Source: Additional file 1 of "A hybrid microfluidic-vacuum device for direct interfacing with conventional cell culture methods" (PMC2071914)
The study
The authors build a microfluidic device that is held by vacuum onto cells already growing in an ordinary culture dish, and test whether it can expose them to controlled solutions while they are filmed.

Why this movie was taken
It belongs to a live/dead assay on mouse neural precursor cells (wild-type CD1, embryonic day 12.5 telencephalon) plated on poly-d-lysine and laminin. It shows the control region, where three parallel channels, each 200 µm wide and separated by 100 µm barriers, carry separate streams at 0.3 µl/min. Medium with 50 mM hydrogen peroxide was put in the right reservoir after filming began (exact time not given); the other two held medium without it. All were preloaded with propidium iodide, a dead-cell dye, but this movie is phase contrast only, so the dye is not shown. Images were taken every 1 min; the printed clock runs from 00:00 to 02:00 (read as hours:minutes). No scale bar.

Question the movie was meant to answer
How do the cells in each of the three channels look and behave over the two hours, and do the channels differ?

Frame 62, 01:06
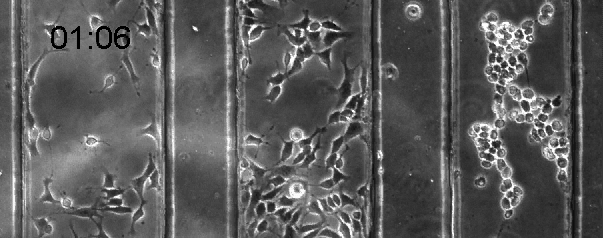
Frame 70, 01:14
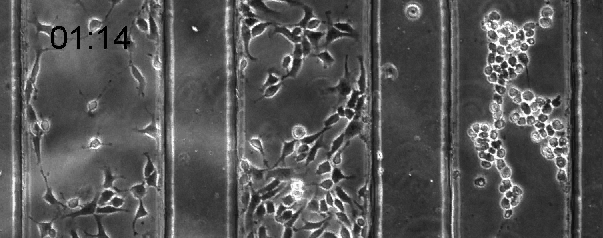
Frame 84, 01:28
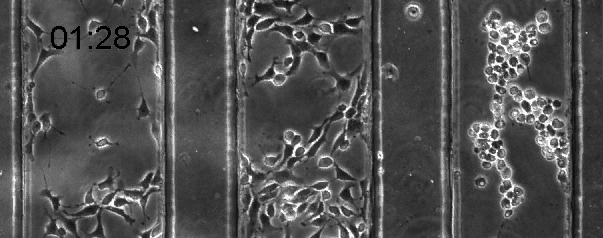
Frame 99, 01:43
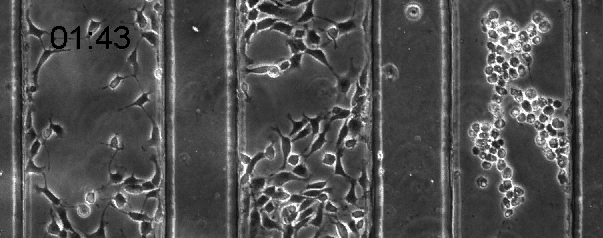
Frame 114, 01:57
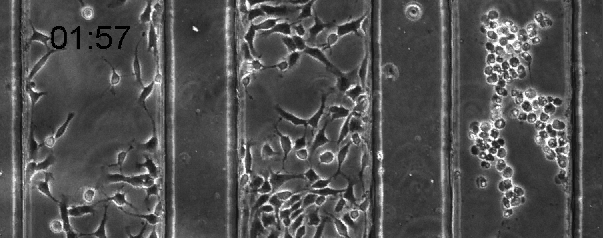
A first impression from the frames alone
The lone cell moves into the chain only after a chain process reaches toward it. For more than an hour the lone precursor probes with fine processes but travels little. From about 01:04 a dark chain cell holds up a process in its direction. By 01:43 a thin link appears to join them, and the lone cell then moves down to the chain by about 01:50. The order suggests contact-triggered recruitment, perhaps by adhesion and traction along a shared process, rather than random wandering. Frames show the order; one event cannot separate contact from coincidence or flow.

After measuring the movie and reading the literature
Lone brain precursor nears neighbours after processes touch
One isolated mouse brain precursor cell moved about 27 µm toward a group of cells after a fine process from each side met, but only 3 of 7 comparable contacts were followed by approach, so touching is not shown to cause the move.

The cause of this approach cannot be settled: no link was cut, no adhesion blocked, no force measured. The one general test available came out mixed. Of 7 contact episodes found by eye in 5 cells and 2 movies, 3 were followed by approach, 2 by movement away and 2 by no approach.

What is seen, once: in the peroxide-free left channel, a cell at the edge of a small group reached toward a lone precursor at frames 64-78 and withdrew. It reached again from about frame 86 while the lone cell extended its own process. They met at frame 95, about 01:39, where dark-line continuity rose from 0.88 to 3.0, against an empty-substrate maximum of 1.0. Speed toward the group then rose from none to 2.1 px/frame, stopping at about frame 109. The move is about 27 µm. In 59 overlapping windows before contact the largest movement toward the group was 1.1 px, which favours a contact effect in this cell. Drift does not explain it.

Corrections: the cell had already moved 25 µm away from the group in frames 33-47, with no link detected, and was creeping right before contact. It stops about 32 µm from the neighbour's centre and does not join the chain. The neighbour also advanced. Continuity slightly exceeded the empty maximum at a few earlier frames, so brief earlier touching is not excluded, and the measure misses thin threads.

Against contact as a switch: the upper isolated cell was linked at frames 50-62 and then moved 31 px away; linked again at 96-105 it stayed. A left rounded cell moved away while a thread ran to the group. A linked cell in the gradient movie did not approach, although peroxide may have slowed it. For it: a lower rounded cell moved onto the chain, and the upper cell came back along a faint link.

Pulling is weakly supported: the link is bent at frames 95-101 (rough tracing) and the fastest step follows its fading. An ordinary process-led step by a motile cell, perhaps biased by adhesion, is the plainest reading.

The source paper's three figures and text report survival, not precursor movement or contact. Paused zebrafish granule neurons joining chains on contact are known (PMC2766073), as is filopodial adhesion of neural stem cells (PMC3367915). What remains is one ordinary, unreported example.

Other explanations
1. Contact-triggered recruitment, about 25%. For: timing in 1 of 1 such event; no approach after the first reach, which missed. Also a lower rounded cell moved 178 to 201 px in height onto the chain in frames 50-62, near a visible process, and the upper cell came back from 51 to 27 px from its anchor in frames 76-92. Against, 4 of 7: upper cell linked at frames 50-62 (continuity 2.2-5.5) then moved away 31 px; upper cell linked at frames 96-105 (2.1-3.6) moved about 5 px or less; left rounded cell moved from y 151 to 133 AWAY in frames 50-62 while a thread ran to the chain; file 3 cell, linked by eye from about frame 24 to 117, moved about 3 px or less, though peroxide may have slowed it. The upper cell's link during its return was visible by eye but mostly not above the empty range (0.5-0.9 at most sampled frames).

2. Pulling through a taut link, about 10%. For: the distance shrinks while joined. Against: the link is bent at frames 95-101 (traced 29-34 px over an 18-23 px chord for most; the trace is rough and fails at some frames); the fastest step (104-109) comes when the original link has faded and a short process is present. Not a force measurement.

3. Flow, drift or focus, about 3%. Drift under 1 px in the window; the upper cell moved 2.9 px the other way; shear given as 0.004-0.014 dyne/cm2.

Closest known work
Nearest opened: PMC2766073 (passages read). In live zebrafish, isolated granule neurons paused for hours joined a migrating chain on contact (wild-type cells in a Cadherin-2 mutant). Same: a resting isolated neural cell approaches or joins a group after contact. Differs: in vivo neurons and a moving chain; here a mouse E12.5 precursor culture, tip contact, incomplete joining.

PMC3367915 (passages read): neural stem cells adhere by filopodia in about 5 s, some by filopodia up to 12 µm, then oscillate. Differs: an optical trap brings them together, and the time scale is seconds.

PMC4552721 and PMC5536867 (openings only): neural crest contact inhibition, the opposite outcome. Three more searches gave nothing closer. Left as new: only one unreported example in this culture.

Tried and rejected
First tracker jumped; replaced by a registered template tracker, which sits about 5 px up-left after frame 94, then by halo-region centres, which fail at some frames (36, 112-114, 116). Path-darkness link measure spoiled by the halo and dropped. The widest-path measure finds the visible frame 95 contact but misses most of the upper cell's thin long link, so a low value does not prove that there is no thread; this weakens the 'no link' comparison at frames 33-47. The local 'empty' window used for frames 24-50 in a check was contaminated by cells; the clean empty range of a check is used instead. Automatic reach-tip height is noisy and misses the process at frame 94. Link tracing is rough. Drift and repeated frames rejected. Dye at the lone cell checked by eye only, not registered.

